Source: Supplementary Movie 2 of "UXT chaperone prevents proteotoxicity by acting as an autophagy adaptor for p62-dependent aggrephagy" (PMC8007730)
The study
The authors work on UXT, a small prefoldin-like chaperone that binds the autophagy receptor p62, and test what it does to misfolded, aggregate-prone proteins in cultured cells and Xenopus tadpoles.

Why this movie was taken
It follows SOD1(A4V), an aggregate-prone mutant linked to familial ALS, in live HEK293T cells. Cells were co-transfected with SOD1(A4V)-GFP and either mCherry only (vector) or mCherry-UXT; mCherry-positive cells were chosen, but only the GFP signal is shown, in grey. Three rows: (a) vector; (b) UXT; (c) UXT plus 50 nM bafilomycin A1 (Baf-A1), which blocks autophagic flux. Left column: GFP fluorescence. Right column: black and white mask from the authors' code, apparently as in the matching figure; white marks pixels more than three standard deviations above the mean intensity of the whole cell, which the code counts as aggregate. Imaging started right after transfection and treatment, one frame every 15 min for 24 h. No clock or scale bar is visible in the sample frames.

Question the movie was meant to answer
How does the distribution of SOD1(A4V)-GFP change over time in each of the three conditions, and do they differ?

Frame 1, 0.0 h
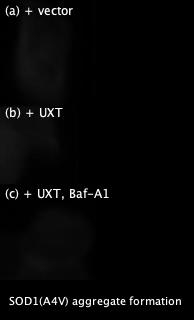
Each of these HEK293T cells is being made to produce SOD1(A4V)-GFP, and how it handles that protein depends on the balance between synthesis, folding, aggregation and clearance. SOD1 is normally a very stable cytosolic dimer. The A4V substitution weakens the fold and dimer interface, so some molecules expose sticky surfaces and can assemble into aggregates. Chaperones and the proteasome deal with many misfolded molecules, while larger clusters can be ubiquitinated, gathered by p62 and enclosed in autophagosomes, which lysosomes then degrade. UXT binds p62, so extra UXT might alter how the mutant is gathered or cleared. Baf-A1 inhibits the V-ATPase that acidifies lysosomes, so it tests whether any UXT effect needs completed autophagy; material could still be collected but not digested.

At the start, the cells in all three conditions hold almost no signal, only a faint, diffuse glow without bright foci. Having just been transfected, they have probably made little reporter, and some of this glow may be autofluorescence. The empty masks agree that no aggregate is detectable, although clusters too small or too dim to resolve could be missed. The three conditions therefore begin alike, with no visible effect of UXT or Baf-A1 yet.

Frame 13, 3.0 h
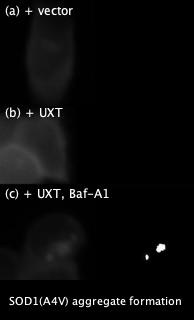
SOD1(A4V)-GFP is now accumulating faster than the cells remove it, but only the cell given UXT plus Baf-A1 concentrates it into foci. In that cell the protein is even until about 2 h. A first small focus passes the threshold by 2.5 h, and by 3 h there is a larger patch with a small companion, while the surrounding signal stays dim. High expression alone therefore does not explain the clustering.

Probably p62-bound material is being gathered, perhaps with UXT's help, but not digested. Alternatively, Baf-A1 may reveal GFP that acidic lysosomes would otherwise quench and destroy. The threshold also scales with cell mean, so modest patches are flagged readily in a dim cell.

The UXT-only cells brighten most yet stay diffuse, so most of their mutant protein is probably still soluble or in unresolvably small assemblies. The vector cell gains little, with a faint inner band below threshold. Vector and UXT alone do not yet differ in detectable aggregation.

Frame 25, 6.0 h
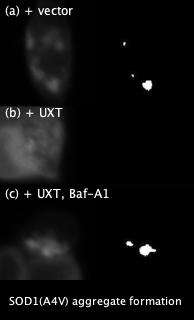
The vector cell has now begun to aggregate its mutant SOD1, quite abruptly. Until 4.5 h its signal is mostly even apart from one soft spot at the edge of the dark, probably nuclear, centre; at 5 h further foci appear, one passes threshold at 5.2 h, and by 6 h patches surround the dark centre, with the largest near one end of the cell. Such a lag followed by rapid onset fits nucleated assembly once misfolded protein outpaces chaperones and degradation, with several sites starting separately. The diffuse signal hardly changes meanwhile, so the protein added since 5 h is going mainly into patches.

Under UXT plus Baf-A1, the patches brighten into a band beside the neighbouring cell, and the main flagged cluster grows mostly between 5 and 5.5 h. Continued synthesis, merging or undigested cargo could each contribute. Clustering is thus not special to Baf-A1, as the 3 h note might suggest; it began earlier there.

The UXT-only cells remain brightest and unflagged, but turn mottled from about 5 h. Small assemblies may be forming there, since high diffuse signal raises the threshold. UXT may be delaying large aggregates rather than preventing all clustering.

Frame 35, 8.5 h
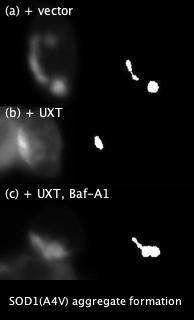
The mutant SOD1 is now being consolidated, and the UXT-only cells have made their first detectable aggregate. There, the mottling seen earlier sharpens into bright spots by about 7 h, when a first speck passes threshold, and one spot becomes an elongated band by 8.5 h while the mottling around it fades. This suggests that small assemblies are being gathered, perhaps by p62 bridging or microtubule transport, although local growth would look similar. Much signal stays diffuse, so UXT has not prevented aggregation. Its later onset despite high expression still fits a delay, but so few cells cannot prove it.

In the vector cell, separate foci along one side of the probable nucleus join into a curved band between about 7.2 and 8 h, beside a persistent, rounded body. Merging and continued recruitment are both plausible.

Under UXT plus Baf-A1, the cluster becomes a more compact, tailed mass. Its flagged area swings widely, but its brightest part is about a third brighter than at 6 h while the surrounding cytoplasm stays as dim as before, so it is still gaining mutant protein.

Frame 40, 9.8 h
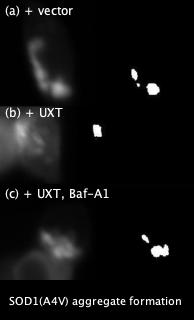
The aggregate in the UXT-only cell proves changeable rather than fixed. Its band is sharpest and its flagged area longest at about 8.8 h, then it loosens into a broader, dimmer patch while separate streaks reappear in the cytoplasm beside it, leaving a shorter flagged block by 9.8 h. The consolidation I described at 8.5 h was therefore only transient. Loose clusters may be coming apart and rearranging. This need not mean that UXT makes them fluid: in photobleaching tests with degradation blocked, UXT instead reduced the movement of SOD1(A4V) within aggregates [PMC11910115]. Autophagic removal or tilting out of focus could also dim the band, and the returning streaks argue against simple clearance.

In the vector cell, the rounded body persists, while the curved band straightens and closes up against it, as if its material were being drawn together. The band's thinner flagged link drops out, although its signal remains continuous.

Under UXT plus Baf-A1, the mass becomes lumpier and its tail separates in the mask, but it neither clearly grows nor clears.

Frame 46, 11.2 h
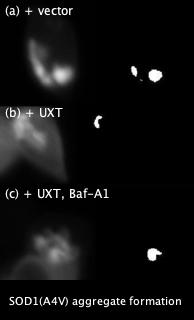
The mutant SOD1 is now held in two different ways: the vector cell keeps packing it into a dense body, while both UXT conditions hold it in loose, shifting clusters. In the vector cell, the rounded body brightens at nearly constant flagged area, the adjoining band smooths, and the hook at its far end fades. Material may be moving into the body, though new synthesis could also feed it.

Under UXT plus Baf-A1, the mass opens into several dimmer lobes. Its flagged tail shrinks steadily and is gone by 11.2 h, and the main flagged region contracts after about 10.5 h. Its brightest part stays about as bright as at 9.8 h, so this is redistribution of material that is still there rather than clearance. The lack of gain since about 8.5 h also argues against steady build-up of undigested cargo over this stretch.

In the UXT-only cell, the separate streaks gather into one thicker streak beside the original patch, which is flagged only as a thin crescent by 11.2 h. That supports rearrangement, with small assemblies being regrouped, but the flagged area flickers too much to show net loss.

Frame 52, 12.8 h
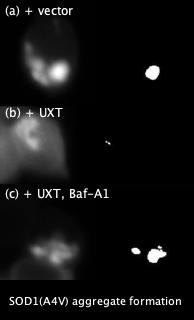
The vector cell keeps adding mutant SOD1 to its dense body, while the clusters in both UXT conditions are still being remodelled. In the vector cell, the rounded body brightens and enlarges slightly as the adjoining band turns from smooth to lumpy. The band loses its last flag by 12.2 h but is still plainly visible, so it has not dissolved; the brightening body probably raises the threshold. Transfer into the body and new synthesis both remain possible.

In the UXT-only cell, the patch and streak are flagged separately from 12 h, then form one curved cluster by 12.8 h. Only specks stay flagged, yet the cluster is still bright, so this is redistribution within a bright cell rather than demonstrated autophagic clearance.

Under UXT plus Baf-A1, the lobes draw together into a flatter mass, and a side lobe is flagged again from 11.5 h. The opening seen at 11.2 h was therefore reversible. The mass is also about a fifth brighter than at 11.2 h, at similar extent and with its cytoplasm still dim. Tighter packing could add to that, but renewed accumulation, perhaps of undigested cargo, is likely.

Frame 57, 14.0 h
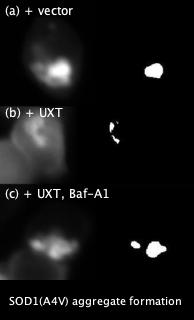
The vector cell is now crowding its remaining band of mutant SOD1 against the dense body. The band's near part presses against the body, which changes from round to broad and angular, and the flagged area spreads toward the band from about 13.5 h. The far arm dims and blurs but stays visible, so it may be leaving focus as well as giving up material. Growth on the side facing the band is compatible with transfer or coalescence, but overlap in depth would look the same. The irregular outline suggests material that does not quickly round up like a liquid. Across the dark, probably nuclear, region from the main mass, two small foci become distinct from about 13 h, so aggregation is not confined to the large assembly.

The UXT-only cell keeps its loose, curved cluster while its own outline rounds against its neighbour. The flags vanish at 13.5 h and return in pieces, although the cluster is visible throughout, so it hovers near threshold rather than dissolving and re-forming.

Under UXT plus Baf-A1, the main mass and side lobe persist. The main lobe looks fuller at 14.0 h, but one frame cannot establish growth.

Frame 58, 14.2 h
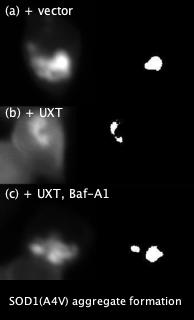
The vector cell's band of mutant SOD1 is still there, not absorbed into the dense body. Within 15 minutes its dimmed far arm is sharp again, curving from the body around the dark, probably nuclear, region. Reassembly that fast is unlikely, so the arm's earlier fading was probably the cluster tilting or leaving focus, and that weakens the case for transfer into the body. The body itself stays compact and bright while shifting within the cell together with the adjoining band, as if the two are physically linked or carried by the same cell movement. Its flagged area now narrows into a tongue on the band side.

The UXT-only cell keeps the same loose, curved cluster, with slightly thicker flags that are within its usual flicker. Under UXT plus Baf-A1, the main flagged region is slightly smaller, so the fuller lobe at 14.0 h was not sustained growth; neither cell shows net accumulation or clearance over this interval.

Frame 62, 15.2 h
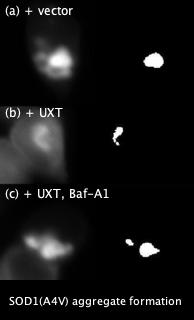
The vector cell rearranges its mutant SOD1 without visibly adding to it, while the UXT-only cell still keeps its cluster loose. In the vector cell, little changes until 14.8 h; by 15.0 h the body's flagged area widens toward the band, and by 15.2 h it is a broad oval as the far arm breaks into dim patches. The assembly as a whole is no brighter than at 14.2 h. Some transfer into the body is plausible, but this arm has faded and returned before, so a change in tilt or focus is not excluded. A lower strand stays distinct beneath the body, so coalescence is incomplete.

The UXT-only cluster softens but remains visible, its two flagged pieces giving way to one near 14.8 h. That is probably local rearrangement rather than clearance.

Under UXT plus Baf-A1, the lumpy main lobe becomes smoother, rounder and brighter by 15.2 h. The whole assembly brightens by roughly a fifth in the last 15 minutes, too fast for synthesis alone, and its extent does not shrink, so simple compaction does not explain it either. The cluster shifts as the neighbouring cell's outline rounds beside it, so a change in tilt, depth or focus is likely.

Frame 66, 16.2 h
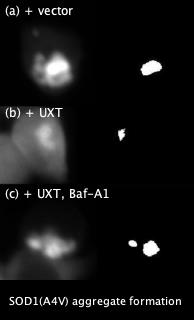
The vector cell keeps its mutant SOD1 in a dense body wrapped by looser material, rather than absorbing that material. The dim patches of the far arm brighten again by 16.0 h and, with the lower strand, form a lumpy cup around the body. Transfer into the body at 15.2 h therefore looks doubtful; the cluster is probably turning as the cell rounds. The body stays intensely bright but changes from oval to bean-shaped. A small separate spot sharpens at the cell's far side by 16.0-16.2 h. Faint foci have been visible there since about 13 h, so this is probably one of them returning to focus rather than a new aggregate.

In the UXT-only cell, the curved cluster blurs into a broader patch, and its flagged crescent shrinks mainly between 15.5 and 16.0 h. Loosening is plausible, with autophagic removal possible, but the persistent signal and earlier recoveries argue against claiming clearance.

Under UXT plus Baf-A1, the main lobe turns lumpy again and its tail loses its flag while staying visible. The assembly keeps the brightness it gained at 15.2 h, so the return of lumps is rearrangement rather than loss.

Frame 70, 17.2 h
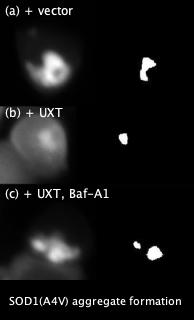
The vector cell's mutant SOD1 now looks like a hollow, curved assembly rather than a solid body wrapped in looser material. Little changes until 16.5 h, but by 16.8 h the intense body dims, a dark hole appears at its side, and the flagged area bends around it; by 17.2 h the surrounding lumps and far arm have smoothed into one continuous curved mass. Such an abrupt switch is more likely a turn of the whole assembly than disassembly, so the single dense body in my earlier notes was probably partly overlapping material seen end-on. The hole may be an organelle or vacuole excluding the protein, though local rearrangement could also open it.

The UXT-only cell rounds up as its lower edge draws in, and its patch becomes more compact, with a smoother flagged spot. Rounding may be squeezing or reorienting the cluster, so this is not clear growth.

Under UXT plus Baf-A1, the lobes and tail move together without net accumulation or clearance.

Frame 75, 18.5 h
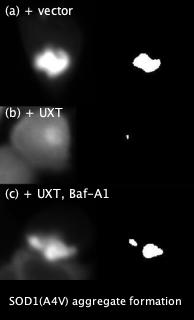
The vector cell abruptly draws its hollow, curved SOD1(A4V) assembly into one compact, very bright mass. It holds its shape until 17.8 h; at 18.0 h a central lump stands apart from the bands around it, and by 18.5 h lump, bands and arm are packed together with only a notch left, and the flagged area is much larger. Synthesis is unlikely to do this in 45 minutes, so compaction of existing material is likelier, perhaps by cytoskeletal pulling or cell rounding, although stacking in depth as the assembly turns would also brighten it.

The UXT-only cell goes the other way: its patch softens and its flag shrinks from 18.0 h to a speck. Dispersal or autophagic removal both fit, but a dim patch remains and earlier losses reversed.

Under UXT plus Baf-A1, the lobes and tail persist nearly unchanged. That contrast would fit UXT needing autophagic flux, but single cells cannot establish it.

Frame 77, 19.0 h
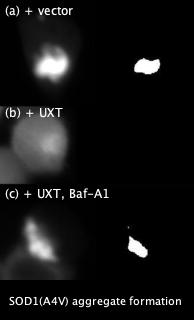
The UXT plus Baf-A1 cell abruptly swings its whole SOD1(A4V) assembly around: it still lies flat at 18.8 h, but by 19.0 h it is a steep, elongated mass with its lobes in line. Because the lobes move together, they are probably physically linked and turned by cell movement or cytoskeletal forces, as the neighbouring cell's outline also shifts. The side lobe loses nearly all its flag but stays visible, so it has not been cleared, and the short tail may simply be hidden by the new orientation.

The UXT-only cell becomes rounder while its patch spreads into a dim haze; its flag vanishes at 19.0 h after a slight rise at 18.8 h. Further loosening or autophagic removal is possible, but the patch remains and earlier flags returned.

The vector cell keeps its very bright mass, but dimmer lobes reappear on its notched side by 18.8 h. The packing described at 18.5 h was therefore incomplete, and partly overlap in depth.

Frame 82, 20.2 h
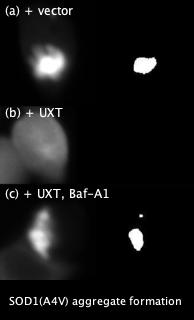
The UXT-only cell has now stayed without detectable aggregate for more than an hour, its longest such stretch since its first flag at about 7 h. Its patch fades mostly between 19.0 and 19.2 h and remains only a weak, shifting haze, while the diffuse signal stays strong. This sustained loss makes real loosening or removal likelier than the brief flicker I allowed for at 19.0 h. UXT-p62 assemblies may be dispersing or being taken up by autophagy, but the cell also changes from round to tapered, so some fading could reflect material leaving focus.

Under UXT plus Baf-A1, the aggregate persists and swings gradually upright with its lobes still in line, supporting a physical linkage. The far lobe's flag grows slightly and the main flagged region is retained. This contrast fits a need for autophagic flux, though one cell per condition cannot prove it.

The vector cell keeps its intense mass with short lobes projecting, while its surrounding cytoplasm stays very dim, so most of its detectable mutant SOD1 is probably in the aggregate.

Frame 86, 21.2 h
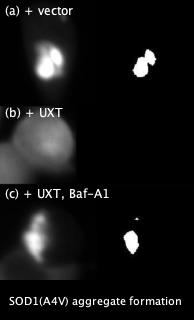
The vector cell's bright SOD1(A4V) mass now resolves into two dense bodies pressed together. It is one broad lump at 20.2 h, lengthens by 20.8 h, narrows at the middle by 21.0 h and is two intense lobes by 21.2 h, their flags still touching. The single mass described at 18.5 h was therefore probably partly two bodies overlapping in depth, now turned side by side. Actual splitting by cytoskeletal pulling is possible, but either way the lobes have not rounded into one, as a freely flowing liquid would.

The UXT-only cell stays unflagged, now for about two hours. It rounds up again from its tapered shape, yet only a soft haze remains after a small spot sharpens briefly at 20.8 h. Loss persisting through these shape changes makes a focus effect less likely, without separating dispersal from autophagic removal.

Under UXT plus Baf-A1, the main lobe persists with little net change. A flagged link toward the far lobe at 21.0 h is gone by 21.2 h, and that lobe remains visible though barely flagged.

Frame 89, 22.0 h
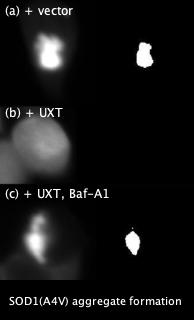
The vector cell's two dense SOD1(A4V) bodies close up again. Their narrow junction has broadened by 21.5 h, and by 22.0 h one intense body carries shorter, dimmer lobes fanning from one end. Because the separation lasted so briefly, true splitting at 21.2 h now looks unlikely; a lobed, linked assembly that turns and overlaps itself in depth explains both views, although some real re-packing is possible. Either way, the cell shows no sign of clearing it.

The UXT-only cell stays unflagged, now for about three hours, while its outline flattens on one side. Faint streaks still cross its central haze, so small or loose assemblies probably remain within the strong diffuse pool, and the loss of detectable aggregate does not mean complete removal.

Under UXT plus Baf-A1, the main lobe persists at similar flagged area. The far lobe loses its last flag by 22.0 h but is still plainly visible and connected, so this is a threshold effect rather than clearance.

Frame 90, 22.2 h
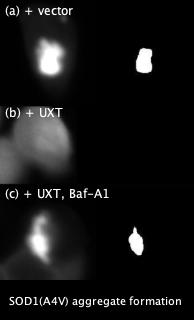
The vector cell's SOD1(A4V) assembly moves with the cell rather than through it. In 15 minutes the intense body and its projecting lobes shift together by a fraction of their own length, and the cell's near end and a small separate spot at its far end shift the same way. The cell as a whole is therefore moving or settling, with no sign that the cytoskeleton is transporting the aggregate on its own. The flagged area keeps about the same size and only becomes squarer, which still supports one physically linked assembly. Small spots have been seen in that far region on and off since about 13 h, so this one is probably an older small assembly rather than new aggregation.

The UXT-only cell stays unflagged and diffusely bright as its outline becomes more tapered. Its central haze is slightly weaker, which could reflect the shape change as easily as further dispersal.

Under UXT plus Baf-A1, the connected lobes and tail persist. A thin flagged link points toward the far lobe again, supporting the earlier view that its lost flag was a threshold effect, not clearance.

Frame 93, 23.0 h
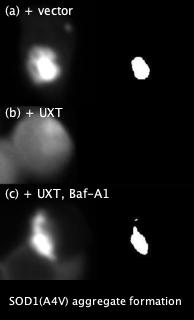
The vector cell keeps its SOD1(A4V) in one linked, irregular assembly that is probably still turning. From 22.5 h the projecting lobes spread along one side of the intense body, and by 23.0 h they form a dimmer, uneven cup around it. The flagged area shrinks modestly to an oval, but the lobes stay bright, so this looks like reorientation or loosening rather than clearance. The small separate spot persists, as it has in most views of that region for hours, so it is a real small assembly. Between 22.8 and 23.0 h it shifts in the same direction as the main mass, which favours movement of the whole cell over selective transport of the aggregate.

The UXT-only cell rounds up again and stays unflagged, now for about four hours. A soft brighter zone appears near its edge at 22.8 h and by 23.0 h stands out from the cytoplasm about as much as the fading patch did at 18.2-19.0 h. It could be thicker cytoplasm, but a loose cluster regrouping below the threshold is equally possible.

Under UXT plus Baf-A1, the assembly persists, a speck of the far lobe is flagged from 22.5 h, and the main flagged region and its intense core enlarge modestly, so it is not being cleared.

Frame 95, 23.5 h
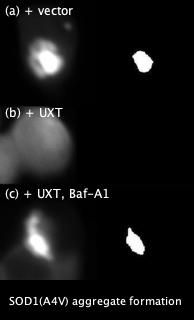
The vector cell draws in the end that holds its SOD1(A4V) assembly. The intense body and its lobes move together toward the small separate spot, mostly between 23.2 and 23.5 h, while that spot barely shifts. The cell's near end retreats by about the same distance as the aggregate, so the aggregate is probably carried by contraction of that end of the cell, or by rotation, rather than pulled alone through the cytoplasm. The flagged area stays similar and the lobes still cup the body, so the assembly is moved, not cleared.

The UXT-only cell's soft brighter zone weakens and stretches out but has not gone: at 23.5 h it still stands out more than the haze of 20-22 h. The cell has now been unflagged for about 4.5 h with a strong diffuse pool, so most SOD1(A4V) is probably soluble or in unresolvably small assemblies, yet a loose cluster below threshold cannot be excluded.

Under UXT plus Baf-A1, the assembly shifts as a unit with its main flagged area retained. The far lobe's flag disappears by 23.5 h, but the lobe remains visible and connected, again a threshold effect.

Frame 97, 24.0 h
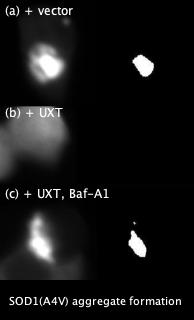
The vector cell's SOD1(A4V) assembly reverses course: between 23.8 and 24.0 h the intense body and its cupped lobes move away from the small separate spot, at similar flagged area, as the cell's near end extends again. The aggregate is probably following shape changes of the cell back and forth rather than being transported.

By 23.8 h the UXT-only cell shifts partly out of view. It stays unflagged, now for about five hours, but a weak brighter zone remains where it leaves the field. Under UXT plus Baf-A1, the linked assembly persists, and a speck of the far lobe crosses threshold again.

Over 24 h, the vector cell formed a lasting aggregate, the UXT-only cell formed a later, looser one that sank below detection, and the Baf-A1 cell kept one that formed early and brightened for most of the day. This fits UXT promoting removal through autophagic flux, but the UXT-only cell's diffuse pool stayed strong and its patch was only a few percent of the cell's signal, so dispersal is equally possible. With so few cells, differing expression and no Baf-A1-only control, the movie cannot separate the two.

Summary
HEK293T cells making SOD1(A4V)-GFP balance synthesis and aggregation against folding, dispersal and degradation. All three conditions begin nearly dark. The UXT plus Baf-A1 cell forms foci first, at about 2.5 h, and keeps a lobed assembly that turns and rearranges but brightens several-fold by 24 h, apart from a pause near 8.5–11 h. The vector cell stays mostly even until about 5 h, then forms several patches, flagged from 5.2 h. These become a dense body with an adjoining band by 8–11 h and a very bright, lobed assembly by 18.5 h, with a small separate focus persisting. In both cells the surrounding cytoplasm stays dim and nearly constant from about 3 h, so almost all further SOD1(A4V) ends up in the aggregate. The UXT-only cell holds a bright, diffuse pool, becomes mottled from 5 h and is first flagged at 7.0 h. Its loose cluster rearranges for hours, fades around 19 h and stays unflagged to the end, although a soft bright zone returns at 22.8–23.5 h. UXT and p62 may help autophagy remove the mutant protein or keep it dispersed; neither protein nor autophagosomes were seen here.

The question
The movie answers this partly. The distributions clearly differ in these cells: vector goes from diffuse to a lasting dense assembly (11.2, 16.2, 21.2 and 24.0 h); UXT alone goes from diffuse to a loose cluster and back to mostly diffuse (11.2, 16.2, then 21.2 and 24.0 h); UXT plus Baf-A1 keeps and enlarges an aggregate (11.2–24.0 h). The UXT-only fading at 19 h shows in the GFP image as well as the mask, so it is not only a threshold effect, but the zone at 23 h stands out as much as the patch did just before it faded, so the loss may not be complete. This fits UXT needing autophagic flux, and a later study also reports SOD1(A4V) aggregates growing and then clearing with UXT but persisting without it [PMC11910115]. One cell per condition, unequal expression and no Baf-A1-only control cannot establish it. The patch was only a few percent of the cell's signal, so the unchanged diffuse pool cannot distinguish removal from dispersal.

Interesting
1. The UXT-only cell holds a strong diffuse pool, whereas cytoplasm stays dim around the aggregate in the vector cell and also in the UXT plus Baf-A1 cell. UXT alone therefore does not explain the pool; higher expression, visible before any aggregate formed, or intact lysosomal flux could. Confidence is low. Test: match expression, fractionate soluble and insoluble protein, add Baf-A1 alone, and repeat in p62- or ATG-knockout cells.

2. The vector and Baf-A1 assemblies swing as linked, lobed units (notably around 19–21 h) without rounding into one drop, whereas the UXT-only cluster loosens. Loosening need not mean more fluid material: with degradation blocked, UXT reduced SOD1(A4V) mobility within aggregates [PMC11910115]. Confidence is moderate for linkage and low for material state, because overlap in depth misled several readings. Test: 3D imaging, FRAP on the loose clusters without inhibitors, and nocodazole to probe microtubule forces.

3. The Baf-A1 cell shows foci hours before the others, though dim. Blocked lysosomes may retain early cargo, or preserve GFP fluorescence. Confidence is low, from one cell. Test: Baf-A1 alone, an acid-resistant tag, and LC3, p62 and LAMP1 markers.

